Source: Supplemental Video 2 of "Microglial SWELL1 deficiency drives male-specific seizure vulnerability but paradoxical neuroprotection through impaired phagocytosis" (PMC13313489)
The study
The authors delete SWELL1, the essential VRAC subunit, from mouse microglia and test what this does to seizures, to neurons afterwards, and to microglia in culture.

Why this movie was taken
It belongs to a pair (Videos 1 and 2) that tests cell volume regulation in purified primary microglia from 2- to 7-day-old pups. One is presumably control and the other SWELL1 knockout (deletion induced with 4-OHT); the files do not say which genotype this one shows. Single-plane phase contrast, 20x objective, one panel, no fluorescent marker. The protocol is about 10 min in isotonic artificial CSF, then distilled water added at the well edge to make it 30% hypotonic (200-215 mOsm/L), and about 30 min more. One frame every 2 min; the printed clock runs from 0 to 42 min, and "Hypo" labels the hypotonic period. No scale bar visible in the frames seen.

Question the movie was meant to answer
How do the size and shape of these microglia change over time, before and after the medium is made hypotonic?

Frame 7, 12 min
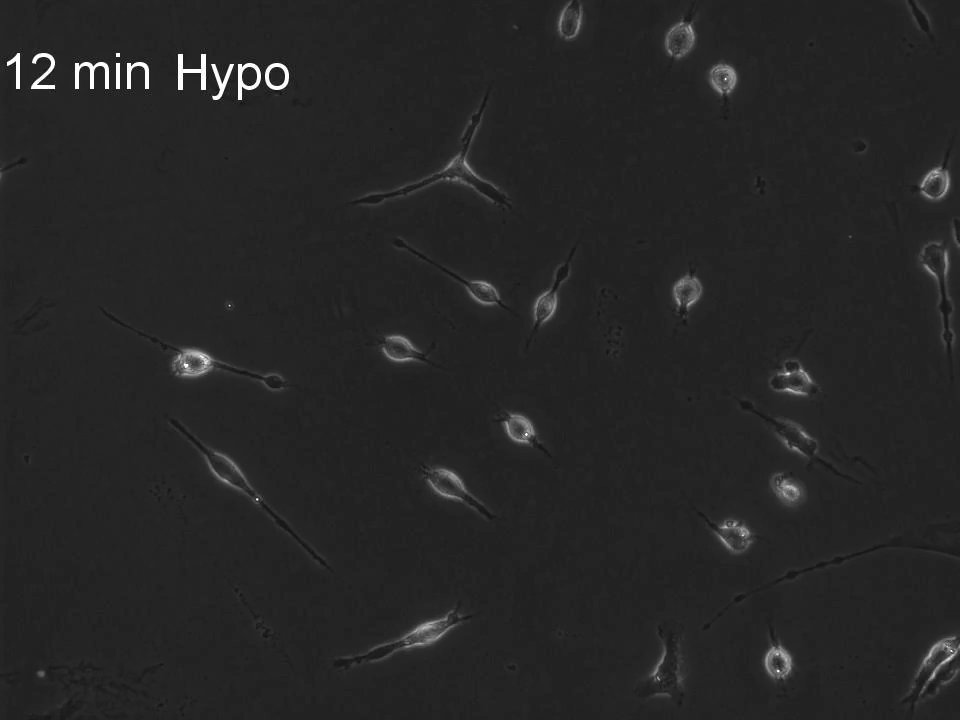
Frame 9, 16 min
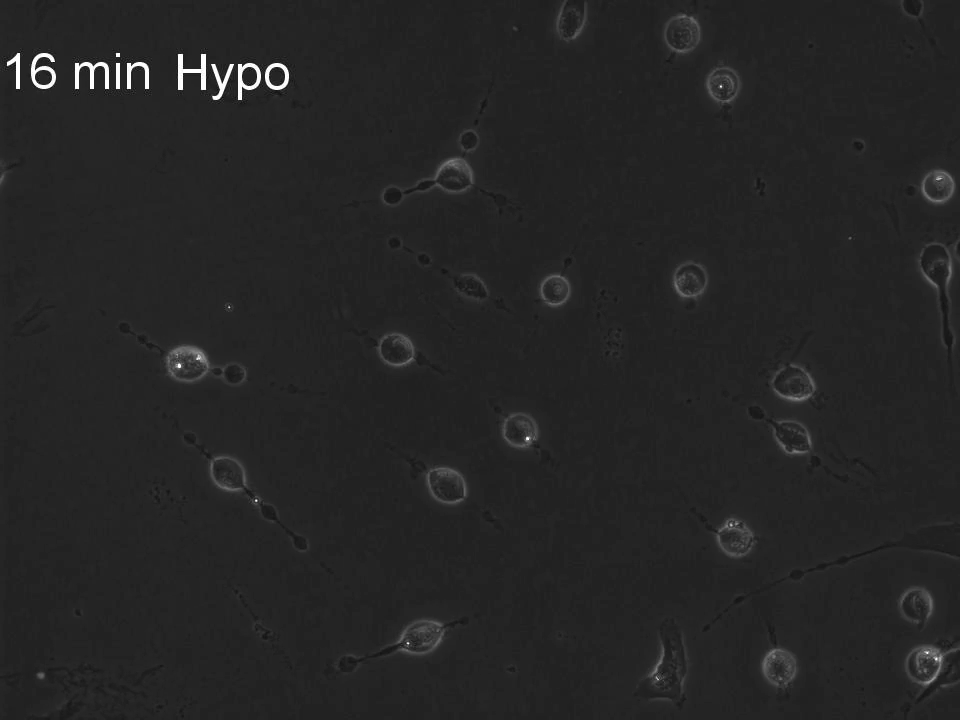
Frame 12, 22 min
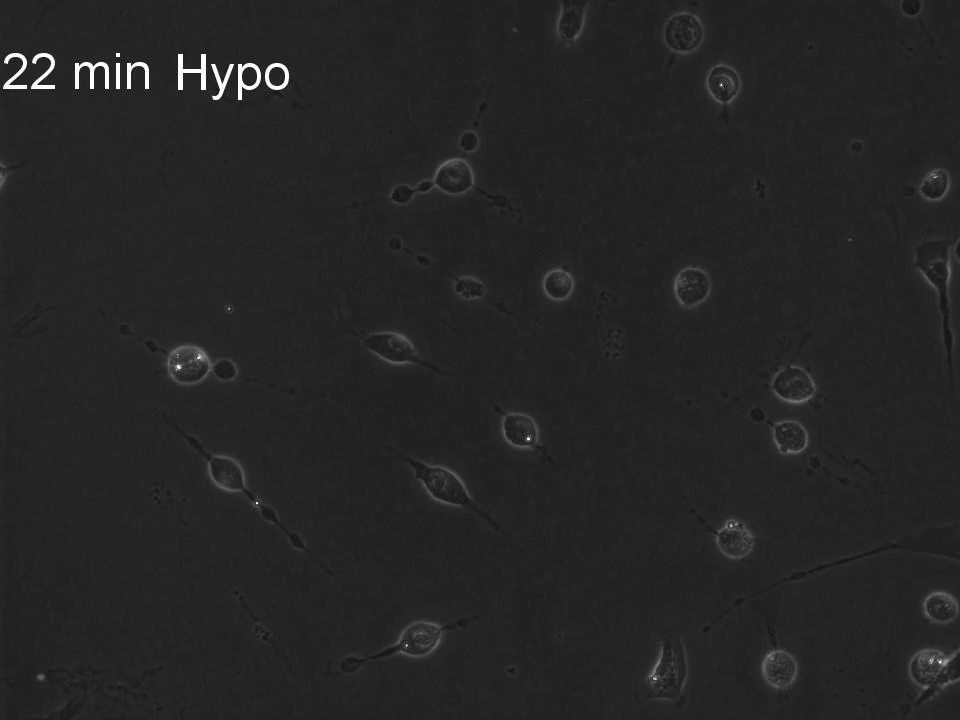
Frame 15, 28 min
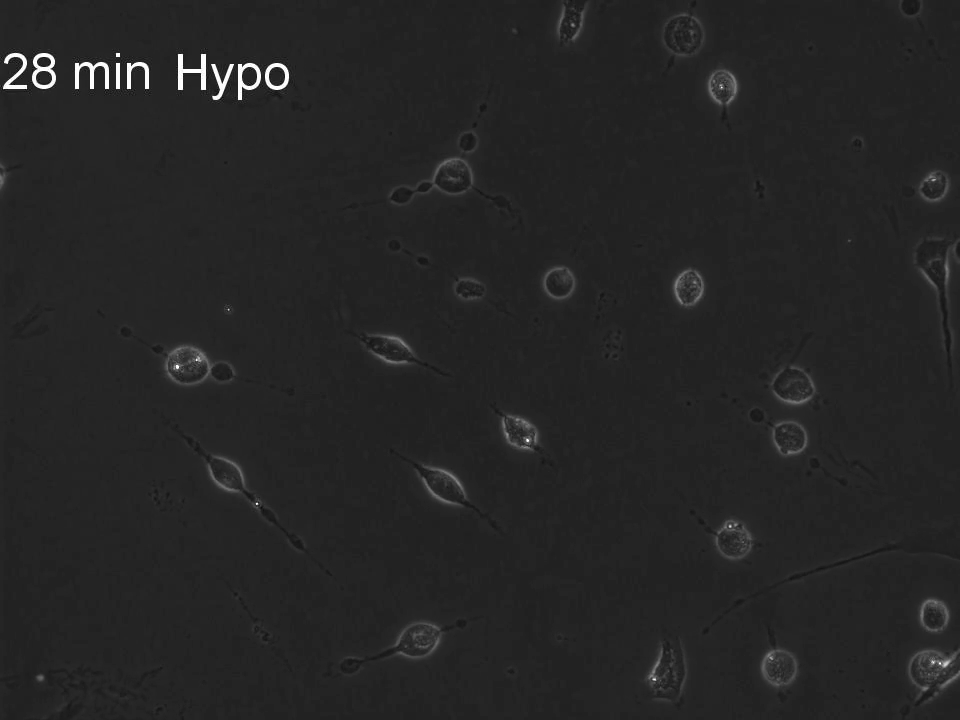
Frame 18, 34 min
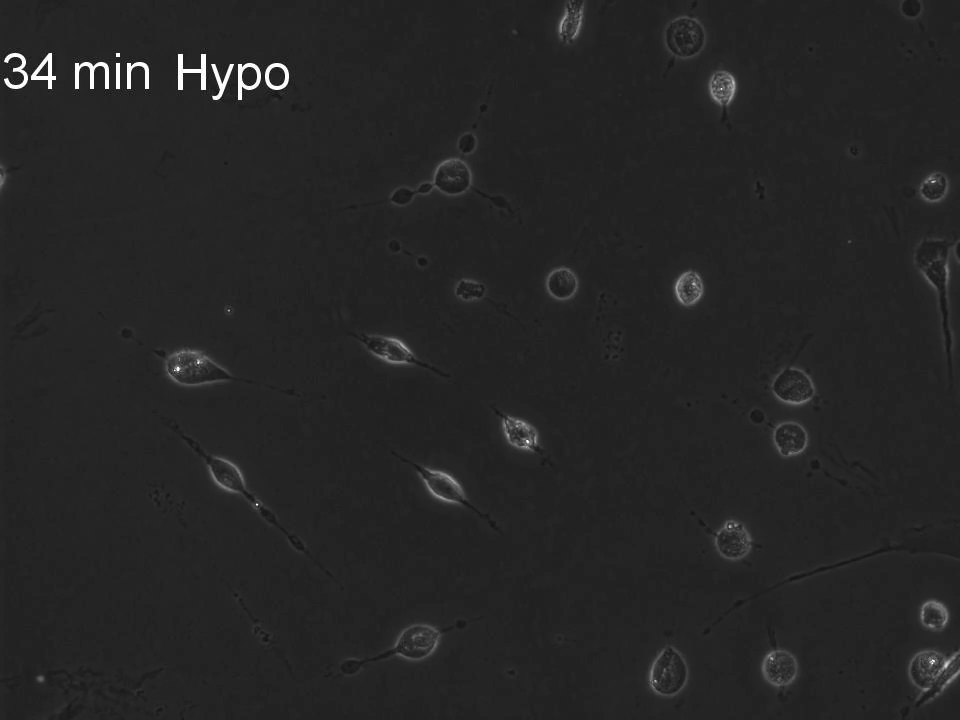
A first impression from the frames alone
Recovery is delayed and starts cell by cell, giving two populations in the same bath. Seen: cells dim further well after 12 min. The central spindles then slim and the compact cell right of centre starts shrinking at about 22 to 24 min, and other cells never start. Recovering cells are still brightening at 42 min. Established: regulatory volume decrease usually begins within minutes of swelling and needs SWELL1-containing VRAC in many cell types. Inference: staggered onset suggests a per-cell threshold, leftover SWELL1, a slower VRAC-independent route, or uneven membrane damage. A uniform loss of VRAC would more simply predict uniformly poor recovery.

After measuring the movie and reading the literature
Some SWELL1-deleted microglia recover from swelling, others barely
In one field of cultured mouse microglia treated to delete a swelling-activated channel, all cells stay swollen for about ten minutes after their medium is diluted, then 6 of 18 recover strongly, starting within about four minutes of each other, while the rest recover little or not at all; the control field also contains cells that do not recover.

A swollen cell normally sheds chloride and organic solutes within minutes, and water follows. SWELL1 is the essential subunit of the channel that lets them out. This movie is the knockout of its pair: the two cKO cells in Supplemental Fig. S1A are recognisable in it.

What could not be tested comes first. The movie has no viability dye, SWELL1 stain, blocker or bath measurement, and there is no second knockout movie. Phase brightness is a proxy for volume, and projected area fails at some thresholds in bright cells. No mechanism is shown.

The delay is real. Field contrast falls until 20 min, then climbs to the end; in control Video 1 it climbs from 14 min. Static debris is unchanged, so this is not focus. But these cells also dim more slowly than control cells, reaching 90% of their dimming at a median of 18 min against 12. Water was added at the well margin, so slower mixing may explain part of the delay. A wait of about 5.5-13 min remains in the six strong recoverers after allowing for it.

Recovery is unequal. Six of 18 scored cells brighten 2.9- to 5.2-fold from their minimum and twelve at most 1.6-fold. Two groups fit that measure and the fraction recovered, but not brightness relative to pre-shock. 'Two populations' is therefore a convenience.

The six strong recoverers start within 3.6 min of each other, five of them within 1.5 min. That does not support a cell-by-cell start for them. Weak risers spread more widely, with poorly defined times.

Unequal recovery is not peculiar to the knockout. Thirteen of 18 knockout and 16 of 21 control cells rise by 15% or more, and five in each field do not. What differs is the delay and a lower final brightness relative to pre-shock (0.48 against 0.77).

The best reading is slow, largely SWELL1-independent volume decrease that works well in a minority, at modest probability. Residual SWELL1, damage to non-recoverers and slow dilution remain open. Three of 16 control risers were also late, so timing alone does not exclude escaper cells.

The paper reports and plots slower mean recovery from five cells per group in one experiment, while its pictures show two non-recovering knockout cells. The nearest earlier work, Lrrc8a-knockout microglia in PMC9304177, gives impaired recovery as whole-frame averages. I found no single-cell description in ten searches. What remains new is modest: in this field the knockout mean mixes recovering and non-recovering cells, so a few hand-picked cells may mislead.

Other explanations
1. Residual SWELL1 or mosaic deletion in recoverers (0.25). For: 4-OHT-induced Cre; 91 +/- 8% mRNA knockdown in brain CD11b+ cells; culture efficiency not found in passages read. Against: all six are late, whereas most control risers are early; but 3 of 16 control risers are late and dilution may be slower here, so escapers are not excluded.
2. Damage in non-recoverers (0.2). For: flat area, dim bodies, beaded processes, one detaching cell. Against: similar share of non-risers in control (5 of 21 against 5 of 18). Interior texture correlation (0.90-0.92 in several non-recoverers, 0.73-0.82 in two, 0.93-0.95 in recoverers) does not decide death.
3. Slow or uneven dilution (0.15 as main cause of the delay; likely contributes). For: water added at well margin, no mixing stated; slower dimming; shared start. Against: neighbours 66 px apart diverge, and a wait remains after allowing for dimming time. It cannot say who recovers.
4. Focus or display artefact (<0.02): debris unchanged.
5. Per-cell threshold: not supported in strong recoverers (start within 3.6 min); not excluded for weak risers.

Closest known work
Nearest: PMC9304177 (Glia 2022, opened by passages): Lrrc8a-KO mouse microglia, 30% hypotonic shock; wild type recovers within 15 min, KO impaired. Same cell type and stimulus; whole-frame calcein means. Left as new: the single-cell description of recovering and non-recovering cells in one knockout field.
PMC13313489 (source, opened): same movie, slower mean recovery.
PMC7679132 (eLife 2020, opened by passages): Lrrc8a-KO macrophages fail to recover; phase videos; DCPIB worsens swelling. Harsher shock (117 mOsm/kg); no subpopulations in passages read.
PMC6678294 (opened by passages): BV-2 microglia recover within 10 min, blocked by DCPIB; means, no knockout.
PMC8783445 (opened by passages): Cre-negative microglial subset under 1% in a Cx3cr1CreER line; too rare for 6 of 18.
PMC7086402 (abstract only): poor agreement of recombination between floxed loci in single neural stem cells.

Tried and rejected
Heterogeneity, or a larger share of non-risers, as specific to the knockout: not supported (5 of 18 against 5 of 21). Strict two populations: depends on the measure. Staggered start in strong recoverers: not supported. Focus drift: rejected. Spatial clustering: not detected, weak power. Interior texture as a death test: not discriminating. Area at higher thresholds: unreliable in recoverers. Cell 557,284 left out because it drifted away. My earlier draft said a large share that never starts was peculiar to the knockout; the matched count removed that.

